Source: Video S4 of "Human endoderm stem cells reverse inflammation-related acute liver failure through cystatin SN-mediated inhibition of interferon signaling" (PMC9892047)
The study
The authors transplant human endoderm stem cells (hEnSCs), or other cell types for comparison, into rodents and pigs with drug-induced acute liver failure, and study how the transplanted cells affect the liver and its immune cells, including macrophages.

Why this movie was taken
It is the intravital recording made with human embryonic stem cells (hESCs, H9 line), the comparison for a similar recording with hEnSCs. Liver failure was induced in mice by intraperitoneal D-galactosamine 24 h before transplantation. EGFP-labelled hESCs (green) were injected into the portal vein, and the liver of the anaesthetised mouse was imaged by confocal microscopy (20x objective). Red is F4/80-PE antibody, given intravenously, which marks Kupffer cells and monocyte-derived macrophages in the liver sinusoids. Two fields are shown one after the other, labelled Field 1 and Field 2. Both the first and last frames carry the label 1.5h; whether this is a time point or a duration is not stated. The paper says imaging covered 1-3 h right after transplantation. Frame interval and scale are not given.

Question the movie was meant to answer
How do the transplanted hESCs and the labelled macrophages behave relative to each other in the living liver?

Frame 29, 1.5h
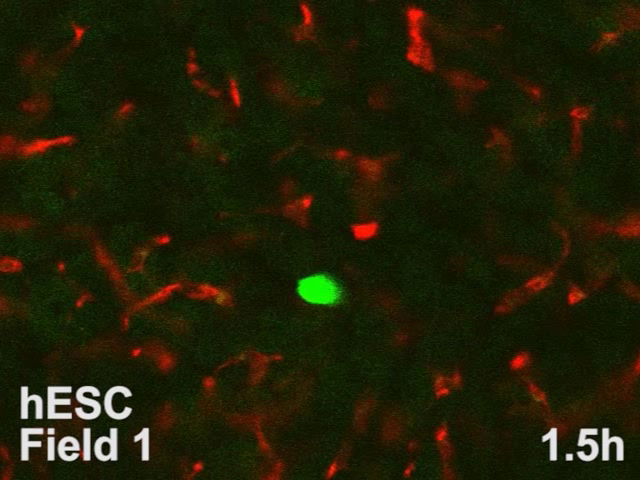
A transplanted human embryonic stem cell sits in the injured mouse liver, with no F4/80-labelled macrophage visibly touching it. Portal blood carries injected cells into the sinusoids, the narrow capillaries between hepatocyte plates, and a cell this bulky has probably wedged in one, though the vessel walls are unlabelled. Its EGFP is strong and its outline smooth and oval, so it has kept its cytoplasm and its membrane is probably intact.

The F4/80 antibody, given through the blood, picks out macrophages exposed to the sinusoids. Many are elongated or branched, as expected of cells stretched along these channels, and the dark tissue between them is mostly unlabelled hepatocytes. Kupffer cells normally clear particles and dying cells from portal blood; after D-galactosamine injury, recruited monocytes can join them, and F4/80 does not separate the two here.

The nearest brightly labelled macrophage is compact, and its edge lies a little more than one stem-cell length from the graft. Its shape could mean a rounded, mobile cell or just a cross-section through a longer one, and contacts above or below this optical plane would be missed. The experiment asks whether macrophages approach, hold or engulf the human cell, or ignore it; one frame cannot show recruitment.

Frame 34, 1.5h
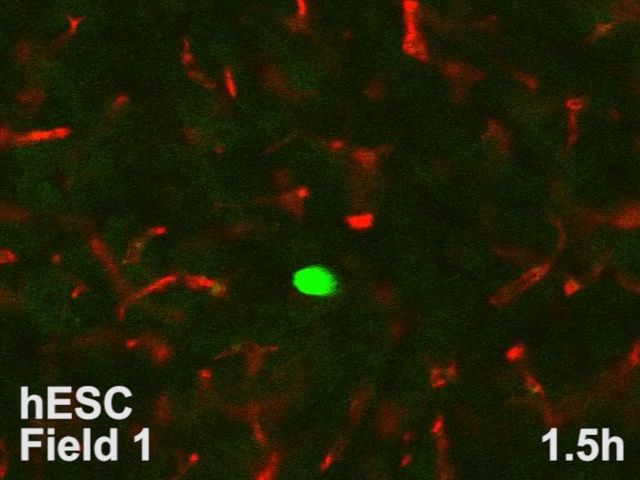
The stem cell stays lodged, and no macrophage approaches it. It and the surrounding F4/80-labelled cells shift together by nearly the same small amount, so the liver itself moved, probably with breathing or slow drift, and none of these cells crawled. Keeping its place among its neighbours supports the earlier idea that the human cell is arrested in a sinusoid, since a cell free in the blood would be swept away. Wedging alone could hold it; adhesion to the endothelium could too, but neither is visible here.

The compact macrophage keeps its distance from the stem cell. Its slightly flatter profile could come from the tissue moving through the optical plane, so it is weak evidence of a shape change. The branched macrophages also keep their positions and reach no new process toward the graft, as expected of Kupffer cells anchored in the sinusoids. With the frame interval unknown, this shows only that no response happened in this stretch, not that macrophages ignore the cell.

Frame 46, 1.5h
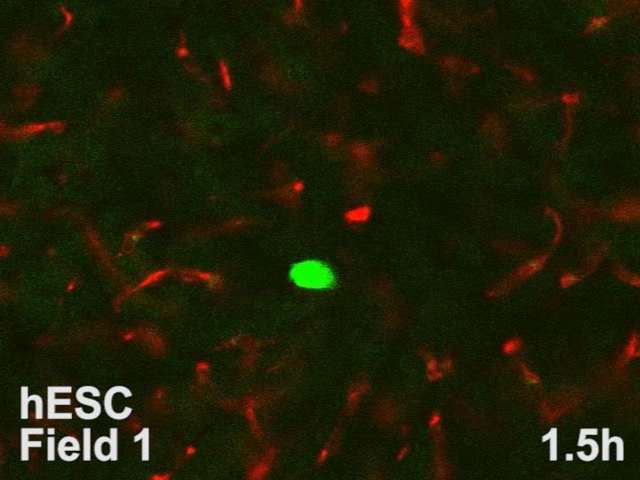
The human stem cell remains arrested, and the macrophages still mount no visible response to it. The compact macrophage changes from a flat block to a tilted wedge but gains no ground on the graft. It may be adjusting its shape in place, but the liver is also sliding through the optical plane: several F4/80-labelled cells fade while other elongated segments come into view across the field. Those new segments are therefore probably existing macrophages, not recruits.

The stem cell's EGFP stays strong and its oval outline unbroken, so it shows no sign of lysis or piecemeal uptake. A few macrophages away from it carry weak signal in the EGFP channel, before and after this interval. That could be autofluorescent lysosomal material or EGFP from transplanted cells eaten earlier; nothing here separates the two, and no uptake is seen happening.

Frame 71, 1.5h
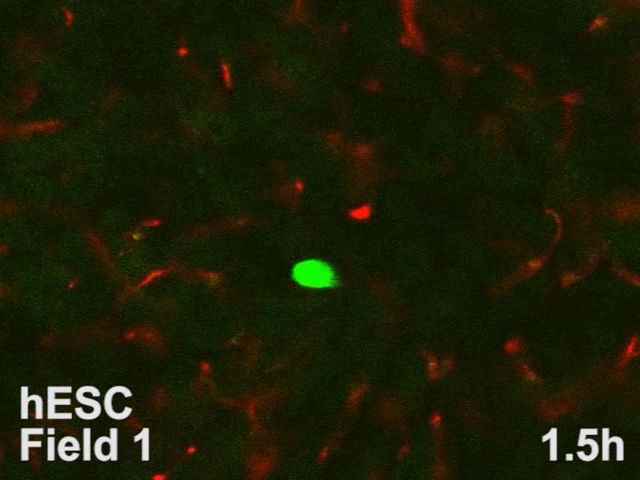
The standoff continues: the human stem cell stays arrested and no F4/80-labelled macrophage moves toward it or extends a process to it. The compact macrophage shows a smaller, more wedge-like profile but remains about as far from the graft. The small sideways shift it makes is largely shared by the stem cell and surrounding macrophages, so the tissue is again carrying them.

F4/80 signal fades gradually in macrophages across the field, near and far from the graft, while their arrangement is preserved. Such a widespread loss fits bleaching of the PE label or further drift out of the focal plane better than macrophages leaving or shedding F4/80. The same drift could account for the compact cell's shrinking profile.

The stem cell keeps a compact body with no fragments or blebs, which argues against gross lysis. Its EGFP looks saturated, however, so its steady brightness, used earlier as a sign of health, could hide a modest leak.

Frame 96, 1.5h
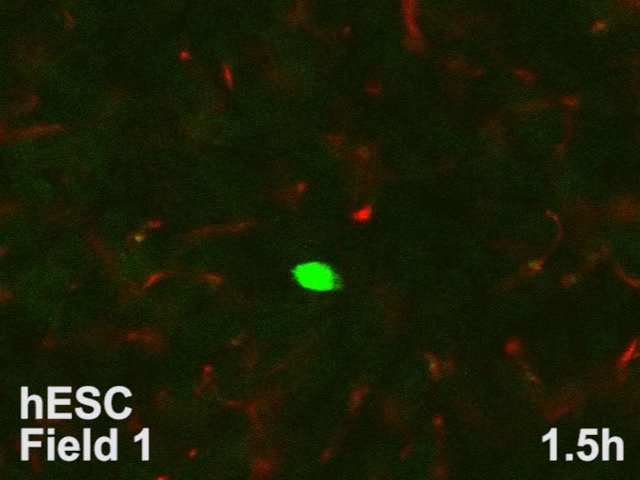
The human stem cell stays arrested and still draws no visible macrophage response, but its outline gradually changes from a smooth oval to a lemon shape with tapered opposite ends. This could be the cell slowly conforming to the sinusoid that holds it, or the liver drifting so that a different level of an already wedged cell is in view. No F4/80-labelled cell touches either tapered end, so nothing suggests a macrophage is pulling on it, and no EGFP fragment separates.

F4/80 signal keeps fading across the field, including in the compact macrophage, which looks smaller and dimmer without closing the gap. One elongated macrophage segment beside the graft instead becomes thinner and sharper. Bleaching alone cannot do that, so focal drift contributes, probably alongside bleaching. The small EGFP-channel spot in a distant macrophage persists as its F4/80 label dims; its origin remains unresolved.

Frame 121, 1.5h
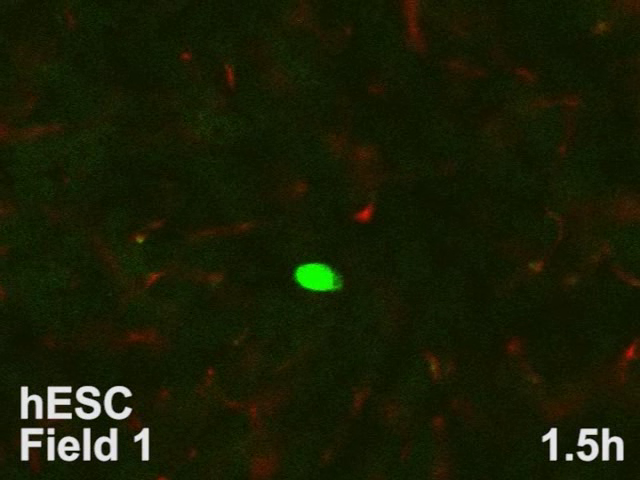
The human stem cell stays arrested without macrophage contact, and one of its two tapered ends rounds off again. That weakens the earlier idea that the cell was steadily moulding itself to a sinusoid, and fits a changing optical section better. The opposite end keeps a dimmer cap of EGFP that is continuous with the body. This is probably a thinner or partly out-of-focus edge of cytoplasm, though a small protrusion or bleb is possible. It does not detach, and no F4/80 signal lies against it, so it gives no evidence of macrophage nibbling.

The compact macrophage now shows a narrow tip pointing away from the graft, while its body keeps its distance. It may be extending a process, but drift could equally be revealing part of a longer cell, a possibility raised at the start. Either way, it is not reaching for the stem cell. F4/80 signal continues to fade across the field while the macrophages hold their arrangement.

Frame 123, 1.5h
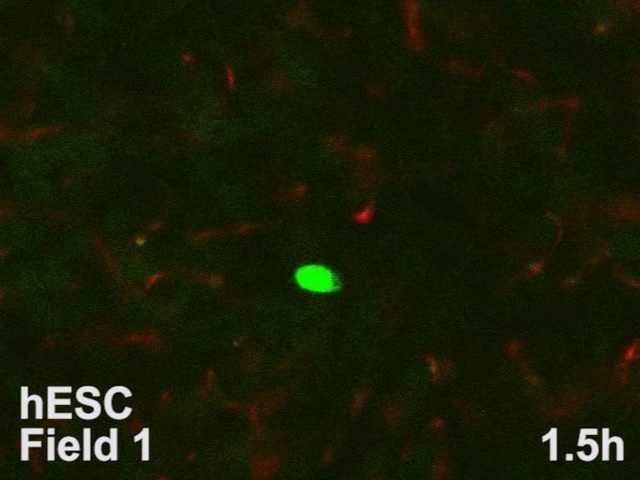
The human stem cell and the macrophages around it do essentially nothing new: the graft stays arrested, the compact macrophage keeps its distance, and the small shift they make is shared by the surrounding tissue.

The one local difference is in the stem cell's dim EGFP cap, which becomes fainter and leaves a small point at one corner, still joined to the body. No fragment separates and no F4/80 signal lies beside it, so a growing bleb or macrophage nibbling becomes less likely. A thin cytoplasmic edge moving through focus is the simpler reading, although a small protrusion being drawn back could look the same.

The compact macrophage's outward tip is no longer than before and perhaps blunter, so it gives no support for a process being extended.

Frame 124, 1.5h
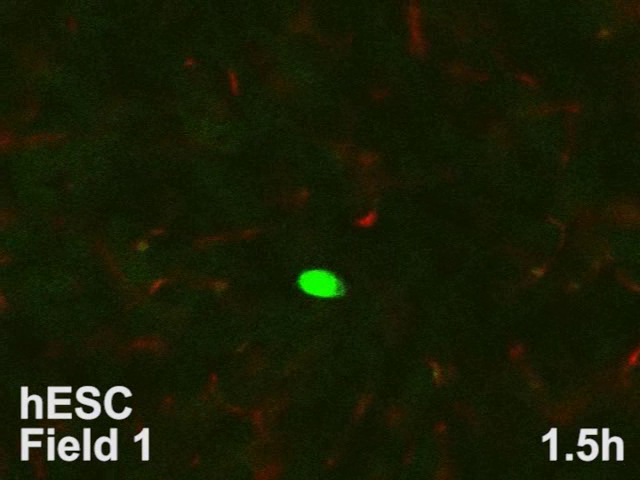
The human stem cell stays arrested and no macrophage engages it. It, the compact macrophage and the surrounding F4/80-labelled cells all shift by nearly the same amount in the same direction, so the liver again carries them and the gap between graft and macrophage holds.

The stem cell's dim EGFP cap changes once more: its corner point blunts into a soft, fuzzy edge, still continuous with the body and free of F4/80 signal. A feature that changes form without growing or detaching fits a thin cytoplasmic margin passing through focus better than a bleb or a bite, though slight membrane movement is possible.

The compact macrophage now looks like a small crescent instead of a wedge. It may be flexing in place, as sinusoidal macrophages can, but its repeated changes of profile have brought no advance, and tissue drift could produce them. The weak EGFP-channel spots in macrophages away from the graft look softer, with no sign of fresh uptake.

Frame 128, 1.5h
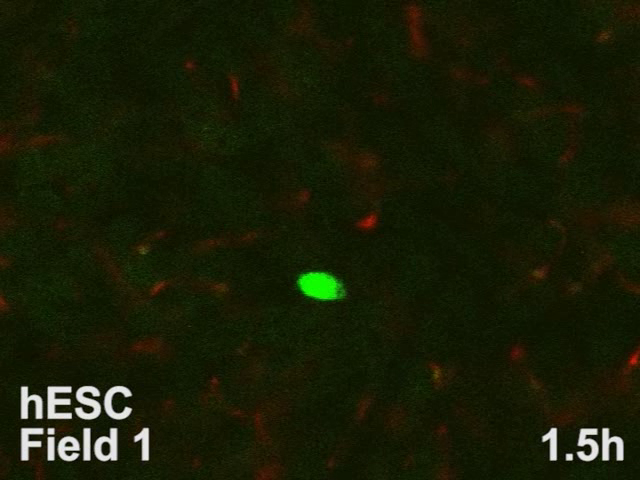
The human stem cell stays arrested and the macrophages still do not engage it; the slight shift it makes is shared by the compact macrophage and the labelled cells around them, so the gap between the two is unchanged.

The compact macrophage's crescent fills back into a wedge. A profile that comes and goes without any advance gives little support to the earlier suggestion of flexing, and fits tissue moving slightly through the optical plane, though small movements in place cannot be excluded.

The stem cell's dim EGFP cap looks a little more distinct at its corner but stays joined to the body, with no F4/80 signal against it. Its repeated fading and return again favours a thin cytoplasmic margin near the edge of focus over progressive blebbing or macrophage nibbling. Over the stretch watched so far, this graft cell has provoked no visible macrophage response in this plane.

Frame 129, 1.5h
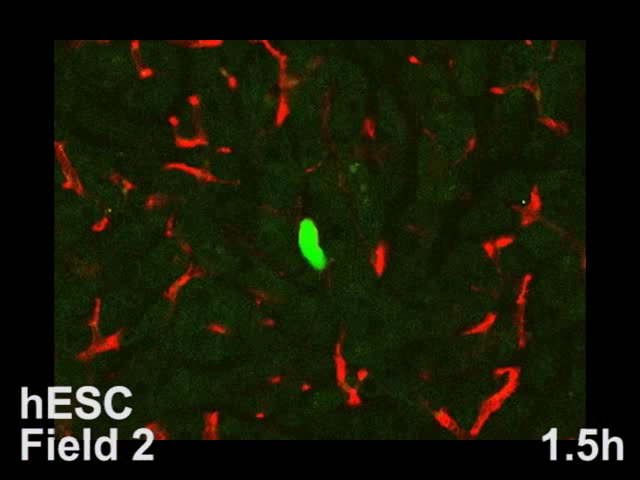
The recording moves to a second field, so the different cells and brighter macrophages here reflect a new site, not a response by those in Field 1. Here another human stem cell is long and gently bent, as if moulded to a narrow, curving sinusoid. That shape supports wedging better than the first cell's oval did, although active elongation could look similar. Its EGFP is strong and its outline unbroken, with no sign of fragmentation.

Hepatocytes glow faintly in the EGFP channel at this site, so sinusoid lumens stand out as dark branching channels, as in other liver recordings (PMC7527534). The nearest bright macrophage, spindle-shaped, lies along the wall of one such channel nearly one graft length away, with hepatocyte tissue between it and the graft. The two therefore probably occupy different sinusoids in this plane, so the macrophage may have no direct path to the graft.

Faint F4/80 signal lies close to both ends of the stem cell, and a weak excess in the same channel overlies the half away from its blurred end. This could be thin or out-of-focus macrophage processes against the cell, background label in the vessel, or spill-over from very bright EGFP. Contact is therefore possible here, but no engulfment is visible, and one frame cannot show recruitment.

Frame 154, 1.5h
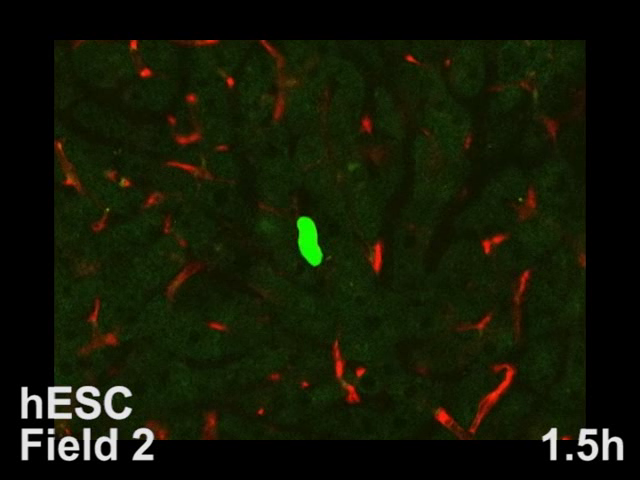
The second human stem cell also stays arrested, and no macrophage moves in to engage it. Its blurred end becomes crisp and rounded and a slight waist appears, turning the bend into a shallow S. The cell may be settling into a winding sinusoid, but tissue drifting through focus could do the same. A dark pocket just beyond its other end, probably the vessel lumen, modestly strengthens the case for wedging.

The spindle-shaped macrophage narrows but gains no ground. A faint flank on its graft-facing side is clearer, yet far too short to bridge the gap. F4/80 dims gradually and unevenly across the field while the macrophages keep their arrangement, again fitting bleaching plus focal drift.

The weak F4/80-channel excess over the graft fades steadily, and so does the signal beyond the rounded end. At the other end a short, slanting F4/80 streak sharpens and persists; it is probably a macrophage process and is now the best candidate for contact. The fading excess cannot separate a process leaving focus from bleaching label or EGFP spill-over, and no uptake is seen.

On the graft's other side a soft EGFP-channel patch without matching F4/80 becomes distinct. It is probably another transplanted cell or hepatocyte autofluorescence coming toward focus. A tiny streak beside the rounded end was already present, so it is not evidence of a newly shed or engulfed fragment.

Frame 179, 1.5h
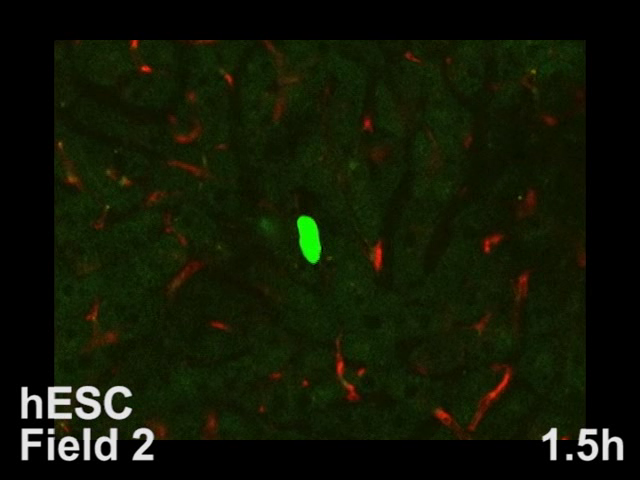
The second human stem cell stays arrested and no macrophage advances on it, but its profile gradually straightens. The waist fills in, the shallow S disappears, and the rounded end narrows to a taper. This weakens the earlier idea that the cell was settling into a winding sinusoid. A different level of a wedged cell drifting into focus explains the change more simply, although slow reshaping or slight drawing-in of that end is possible. Its EGFP stays strong, with no bleb or fragment separating.

The faint F4/80 signal at the opposite end, the last candidate for contact, now fades almost completely. Because F4/80 also dims across the field, this does not show a macrophage process letting go; it only leaves contact less well supported.

The spindle-shaped macrophage holds its position and its faint graft-facing flank grows no longer. The tiny streak by the tapered end becomes a compact spot but stays in place, so it was probably not shed by the graft.

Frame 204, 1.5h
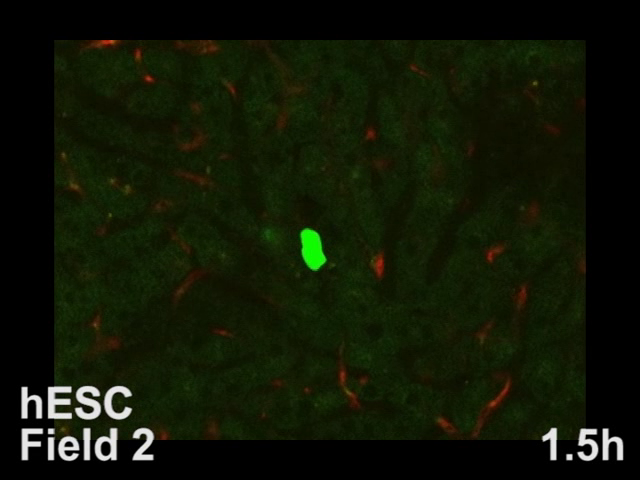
The second human stem cell stays arrested without visible macrophage engagement, but its profile gradually shortens, a slight waist returns, and one end squares off with a blunt corner on the side facing the spindle-shaped macrophage. The cell may be contracting or pushing out a small protrusion. However, a waist that disappears and returns fits different levels of an irregular, wedged cell passing through focus better than steady remodelling. Its EGFP stays strong, no fragment separates, and no clear F4/80 signal touches the corner, so nothing indicates macrophage nibbling.

The graft and macrophages shift together, so the liver carries them and the gap between them holds. The spindle-shaped macrophage becomes shorter and more triangular, with its graft-facing flank still far from the stem cell. F4/80 dims across the field, again consistent with bleaching plus focal drift. The small spot lies nearer the graft's new corner mainly because the graft's outline changed, and it remains separate.

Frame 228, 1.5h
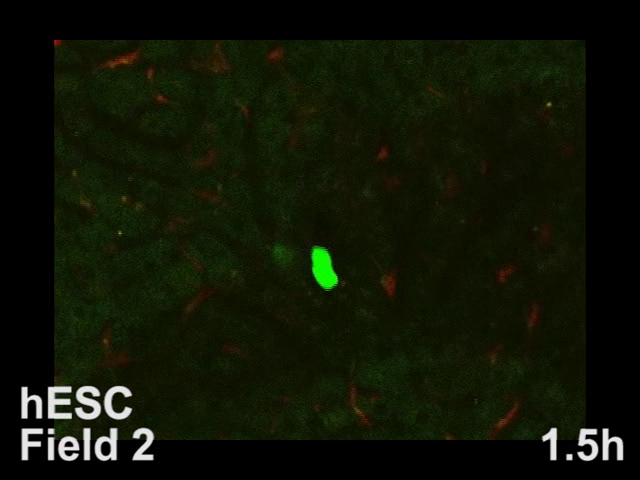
The second human stem cell stays arrested with no visible macrophage engagement. The liver slips slightly one way, then late in the interval slides back and beyond by more than half a graft length, carrying graft and spindle-shaped macrophage together while the gap between them holds. Such uniform motion is not crawling; breathing or a slip of the organ is likely. The graft keeps its place among its neighbours, which supports firm lodging.

The graft's blunt corner rounds off as its gentle bend returns, making a protrusion less likely and a changing optical section more likely. The small spot beside it dims but stays separate.

F4/80 dims around and beyond the spindle-shaped macrophage, where the hepatocytes' faint background falls too. Bleaching of PE alone cannot explain that, so tissue tilting out of focus probably contributes. The macrophage still gains no ground; a hair-thin line from it, faintly present earlier, may be a process but does not reach the graft.

The diffuse EGFP-channel patch on the graft's other side brightens to a compact core midway, then softens again as the liver slides. That rise and fall fits an out-of-focus object, perhaps another transplanted cell, passing nearer the optical plane better than EGFP spreading from the graft.

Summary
Transplanted human embryonic stem cells enter the liver in portal blood. At both sites one stays lodged among its neighbours, probably wedged in a sinusoid, where F4/80-labelled macrophages line the channels and could inspect it. Every frame reads 1.5h, so only order, not speed, is known.

In Field 1 the oval graft cell keeps its place while a compact macrophage stays a little over one graft length away. The gap even widens slightly, because the macrophage's visible profile shrinks from its graft-facing side. The graft's tapered ends and dim EGFP cap come and go, as expected of tissue drifting through the optical plane, though slight membrane movement is possible. In Field 2 a longer, bent graft cell also stays put and ends with a shorter profile. The nearest bright macrophage, spindle-shaped, lines a separate dark sinusoid with hepatocytes between it and the graft, and gains no ground.

Graft and macrophages shift together, so the liver carries them. F4/80 signal falls by more than four fifths in both fields. In Field 1 the hepatocyte background barely changes, so PE bleaching probably dominates; in Field 2 that background also falls in places, so focal drift contributes. Neither graft cell visibly fragments, although saturated EGFP could hide a modest leak.

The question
Partly answered. In these planes the graft cells stay lodged and the two tracked macrophages neither approach nor engulf them. The gap is not closed between the first and last frames of either field. Early in Field 2, F4/80 signal near both graft ends, including a slanting streak at one end, and a weak excess over the graft itself leave thin contact possible. These signals faded without visible uptake, and part of the excess could be EGFP spill-over.

In the companion hEnSC recording, F4/80-labelled cells lie directly against transplanted cells in several fields, so this set-up can show contact. Two hESCs, one optical plane, fading F4/80 and an unknown duration cannot show that macrophages generally ignore hESCs, or that the difference from hEnSCs is typical.

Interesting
1. The Field 2 macrophage and graft appear to sit in different sinusoids, so the lack of approach may reflect vessel layout as much as indifference. Confidence is moderate, since channels could join above or below the plane. Test with z-stacks, labelled endothelium and a flowing plasma dye, comparing macrophages upstream, downstream and in neighbouring channels; this would also show whether the graft obstructs flow.

2. Some macrophages away from the grafts carry weak EGFP-channel spots. Spill from PE is unlikely, because brighter macrophages lack the signal. They may have eaten other transplanted cells, or hold autofluorescent lysosomal material; F4/80-negative granules in nearby parenchyma favour autofluorescence somewhat. Confidence in uptake is low. Test with uninjected injured mice, spectral imaging and staining for human antigens and lysosomes.

3. A diffuse EGFP-channel patch beside the Field 2 graft gradually brightens, peaks late and softens again. It could be another transplanted cell near focus, an autofluorescent hepatocyte or, less likely, leaked EGFP. Confidence in any one origin is low. Test with z-stacks, a nuclear label in the grafted cells and a membrane-impermeant death dye.

